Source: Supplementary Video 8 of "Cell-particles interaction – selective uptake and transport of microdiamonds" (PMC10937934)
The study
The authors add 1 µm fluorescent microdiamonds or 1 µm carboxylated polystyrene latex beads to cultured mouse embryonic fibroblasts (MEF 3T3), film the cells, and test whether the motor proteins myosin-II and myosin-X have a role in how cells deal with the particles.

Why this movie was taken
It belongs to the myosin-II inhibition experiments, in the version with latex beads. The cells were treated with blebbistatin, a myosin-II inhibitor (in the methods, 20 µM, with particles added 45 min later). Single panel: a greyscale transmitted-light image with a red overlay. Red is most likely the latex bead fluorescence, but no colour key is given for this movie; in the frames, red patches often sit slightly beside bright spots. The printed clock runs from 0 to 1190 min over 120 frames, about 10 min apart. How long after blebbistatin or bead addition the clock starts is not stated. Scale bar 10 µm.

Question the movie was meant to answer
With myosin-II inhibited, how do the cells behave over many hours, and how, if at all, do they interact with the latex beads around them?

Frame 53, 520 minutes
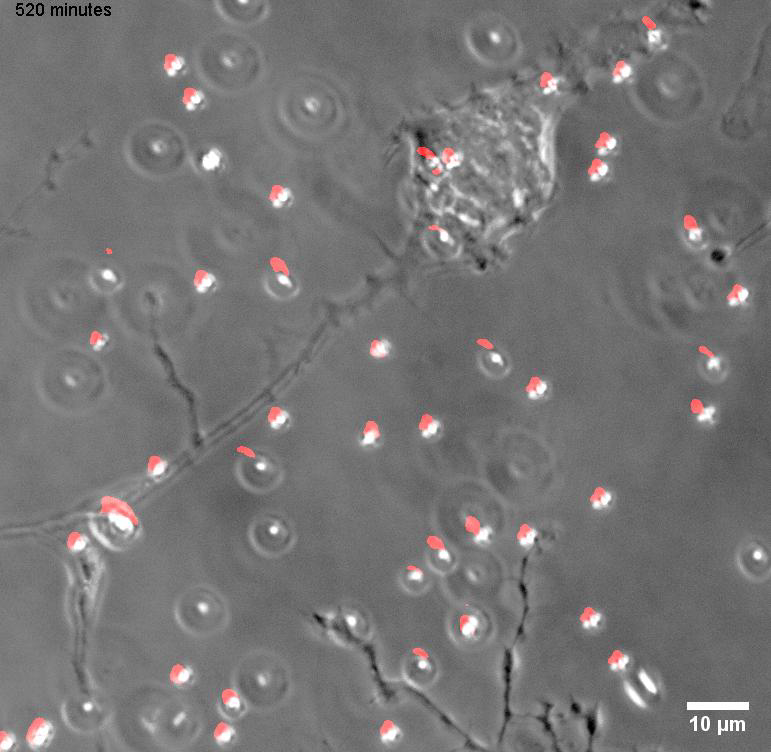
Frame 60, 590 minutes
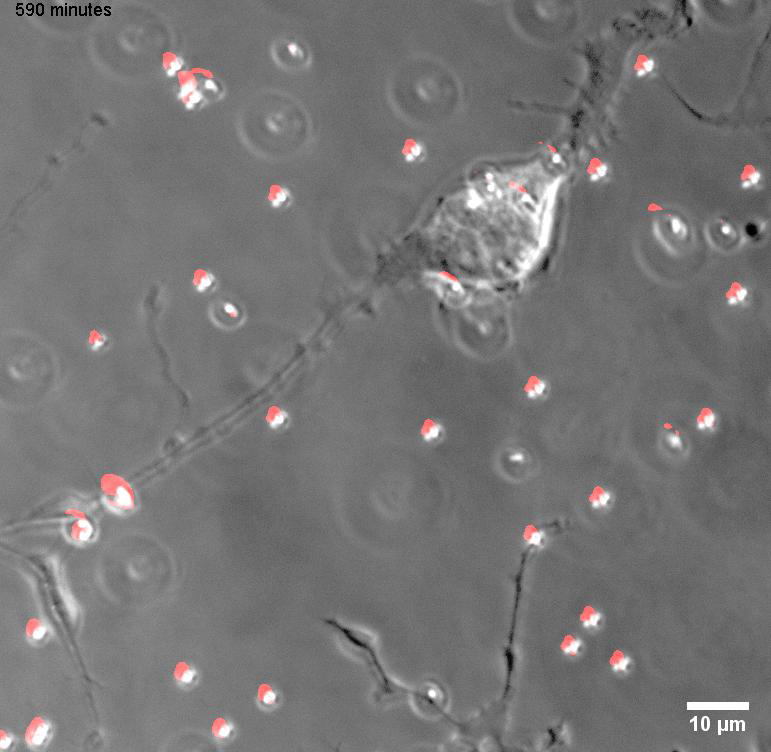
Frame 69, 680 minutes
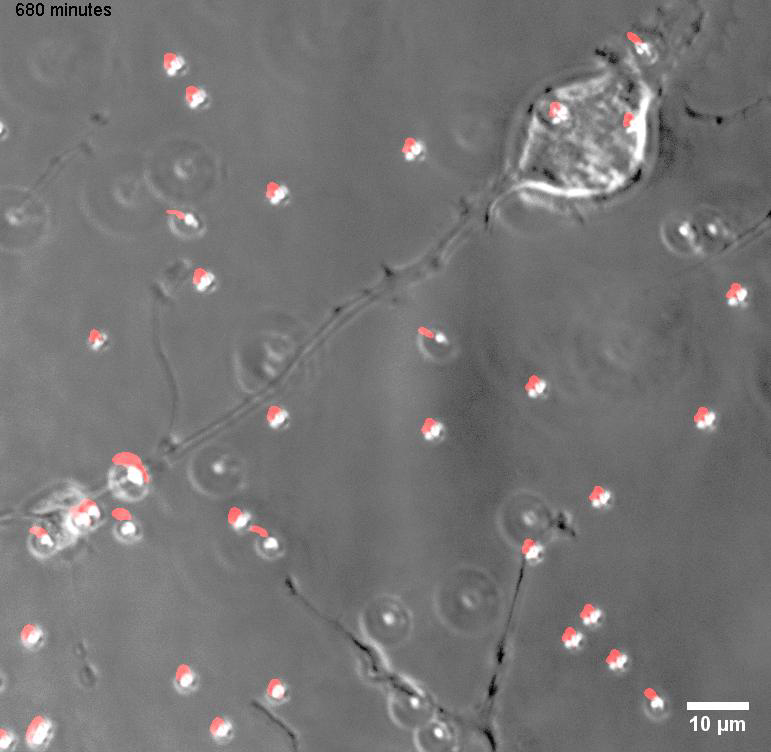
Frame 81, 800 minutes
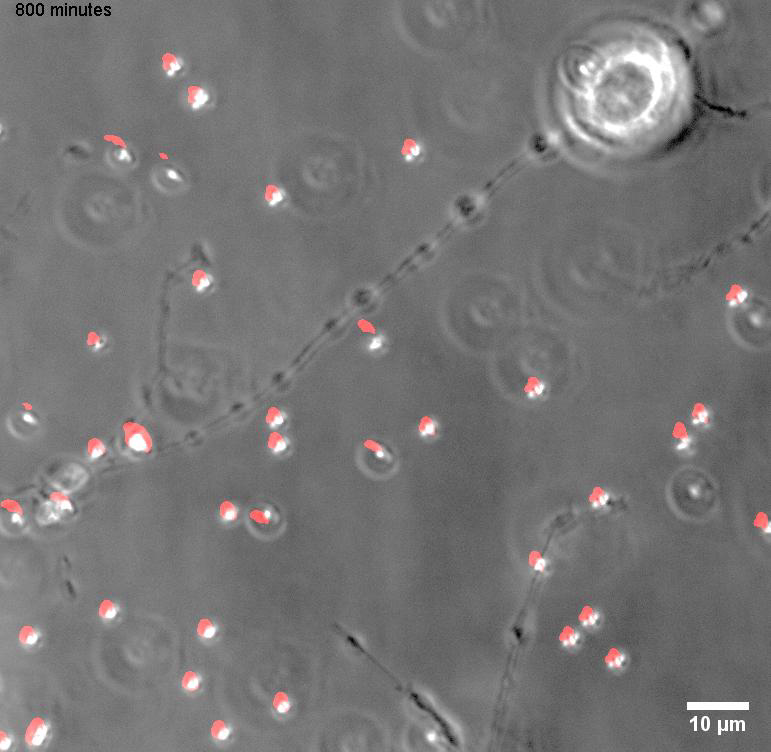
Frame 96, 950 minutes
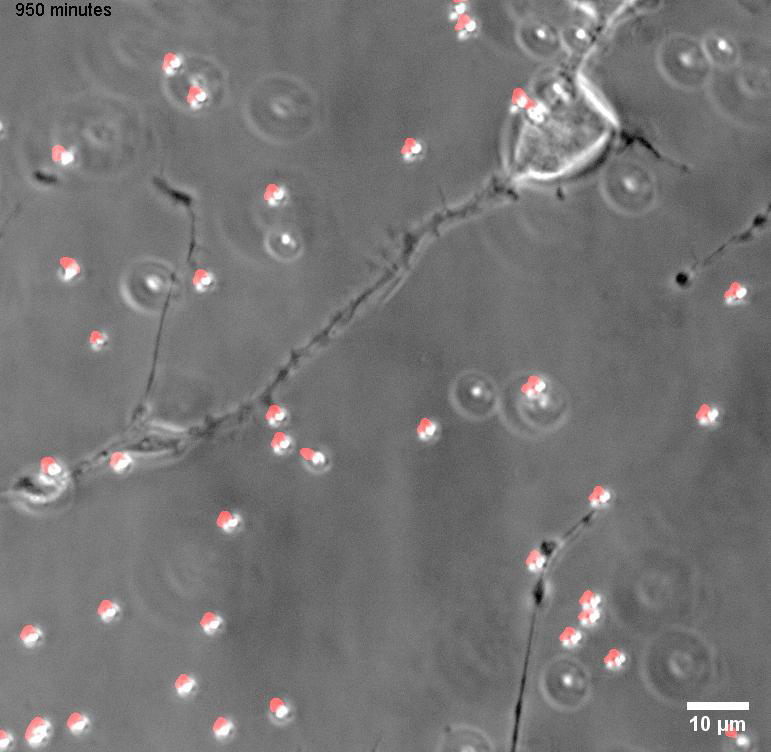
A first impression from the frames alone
A small isolated tip or fragment is reeled in at nearly constant slow speed for almost four hours. Seen in frames: when the descending process collapses, a small dark elongated body remains far below it. Between 680 and 910 min it moves about 25 µm toward the junction mass, roughly 0.1 µm/min, with little change of pace, while nearby settled beads stay put. It is gone by 950. Its motion continues through the main cell's rounding and division. Established: fibroblast rears usually retract by myosin-II contraction, often in jerks. Inference: the steady crawl suggests a thin unseen tether shortening by membrane tension, viscous membrane flow or depolymerisation, or a motile cell fragment. It is one of the clearest cases here of slow retraction presumably without full contractility.

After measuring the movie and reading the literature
A tail tip is slowly drawn back
In a mouse fibroblast culture treated with a myosin-II inhibitor, the tiny bulb left at the end of one collapsed cell tail, apparently still attached by a barely visible thread, crept about 28 micrometres back over four hours, slowly but not at an even pace.

When a fibroblast withdraws a tail, it normally pulls with myosin-II. The first reader noticed that in this blebbistatin-treated culture a small dark body, left below a collapsed process, crept back for almost four hours, and took it for an isolated tip or fragment moving at nearly constant speed.

What cannot be tested comes first: there is no membrane label, no cut, no matched control thread and no measure of drug activity after ten hours, so the force is unknown.

The movement is real, in this one event. The body travels 28 µm between frames 68 and 92, averaging 0.12 µm/min, while two undisturbed settled beads move about 0.2 µm or less. Two details need correcting. The pace is uneven: a jump of nearly 5 µm at collapse, near standstill for 30 min, about 0.14 µm/min for 150 min, then slower. And the body is probably not isolated. In frames 60-66 it is plainly the bulb at the end of the process's thin thread. A faint thread remains in frames 68-74, but the support is weak: one test failed its own control, a second was confused by beads, and only a handful of clean background positions could be used in the third.

The mass edge retreats by roughly 10 µm, so only about 14 of 23 µm travelled by frame 89 is gap closure. A smaller bead rides about 4 µm above the bulb at near-fixed spacing through frame 83, suggesting that shortening is proximal. That is one event, and in Video 9 two beads near a tip instead draw together and merge.

Of four tips followed under the drug, two creep and two do not. Video 9's bulb moves 15 µm in 300 min, 0.05 µm/min. Video 6's stays put for over 200 min, as does one tail tip in Video 12 before washout, by eye. After washout a much thicker tail is pulled in by roughly 37 µm in 20 min, an eye estimate. This fits loss of contractility but does not prove it. The main cell rounds and appears as two cells in this window, a reason to doubt complete inhibition.

In what I examined, the source paper does not report this. It describes a tail of fixed length under the drug and retraction after washout; its figure of this cell stops at 8 h, before the event. No outside paper was opened, so what is left as new is only relative to the source: slow creep of some tail tips under the drug, cause unresolved.

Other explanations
1) Free motile cell fragment. For: small, dark, moves for hours; thread detection is weak after frame 74. Against: visible continuity with the process up to frame 66, motion confined to its line, bead riding with it. About 0.08.
2) Debris, drift or flow. Against: settled beads move 0.22 µm or less net. Under 0.02.
3) Passive towing only, by the mass moving away at fixed thread length. For: edge retreats about 9.6 µm. Against: the gap still closes by about 14 µm. As sole cause about 0.05; as a contribution, likely.
Within the tethered-tip reading, two forces compete and no test here separates them:
4) Residual or recovered myosin-II. For: the main cell rounds and then appears as two cells over frames 79-86 (movie sheets), a reason to doubt full inhibition; blebbistatin's light sensitivity is established knowledge, not checked here. Against: about 15 times slower than the post-washout retraction in Video 12 (about 37 µm in 20 min, by eye), but that tail is much thicker, so the comparison is poor. About 0.4.
5) Myosin-independent shortening (membrane tension, actin loss) limited by adhesion peeling. Fits the speed; untested. About 0.5.

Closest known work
Nearest paper OPENED: PMC10937934 (the source). Same: cells, drug, long beaded tails, swellings carried along tails, tails retracted after washout. Left as new: slow inward creep of a tip while the drug is nominally present, in 2 of 4 followed tips.
Seen only as search openings, NOT opened, so not tests: PMC7617726 and PMC9950420, swellings on retraction fibres shaped by membrane tension; PMC10881163, fibroblasts show irregular, abrupt trailing-edge retractions; PMC4559901, retraction of laser-cut stress fibres with myosin-II isoforms suppressed.
From memory, untested lead: myosin-IIA loss or blebbistatin leaves fibroblasts with long unretracted tails. No outside paper was opened, so novelty against the literature is not established.

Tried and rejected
A first tracking script returned no output, rewritten in a check. A perpendicular-profile tether test failed on its own positive frames. A ridge search with all null positions was not decisive (some nulls equalled or exceeded the axis); restricting it to clean background left 5, 4, 2 and 0 nulls, so it is weak support. Bead tracks b3-b6 were disturbed (net up to 1.9 µm for b6) by neighbouring or arriving beads and not used. The claims 'nearly constant speed' and 'isolated' were rejected. The idea that beads are carried as a rigid unit was not supported in Video 9. Five literature searches gave no direct match.

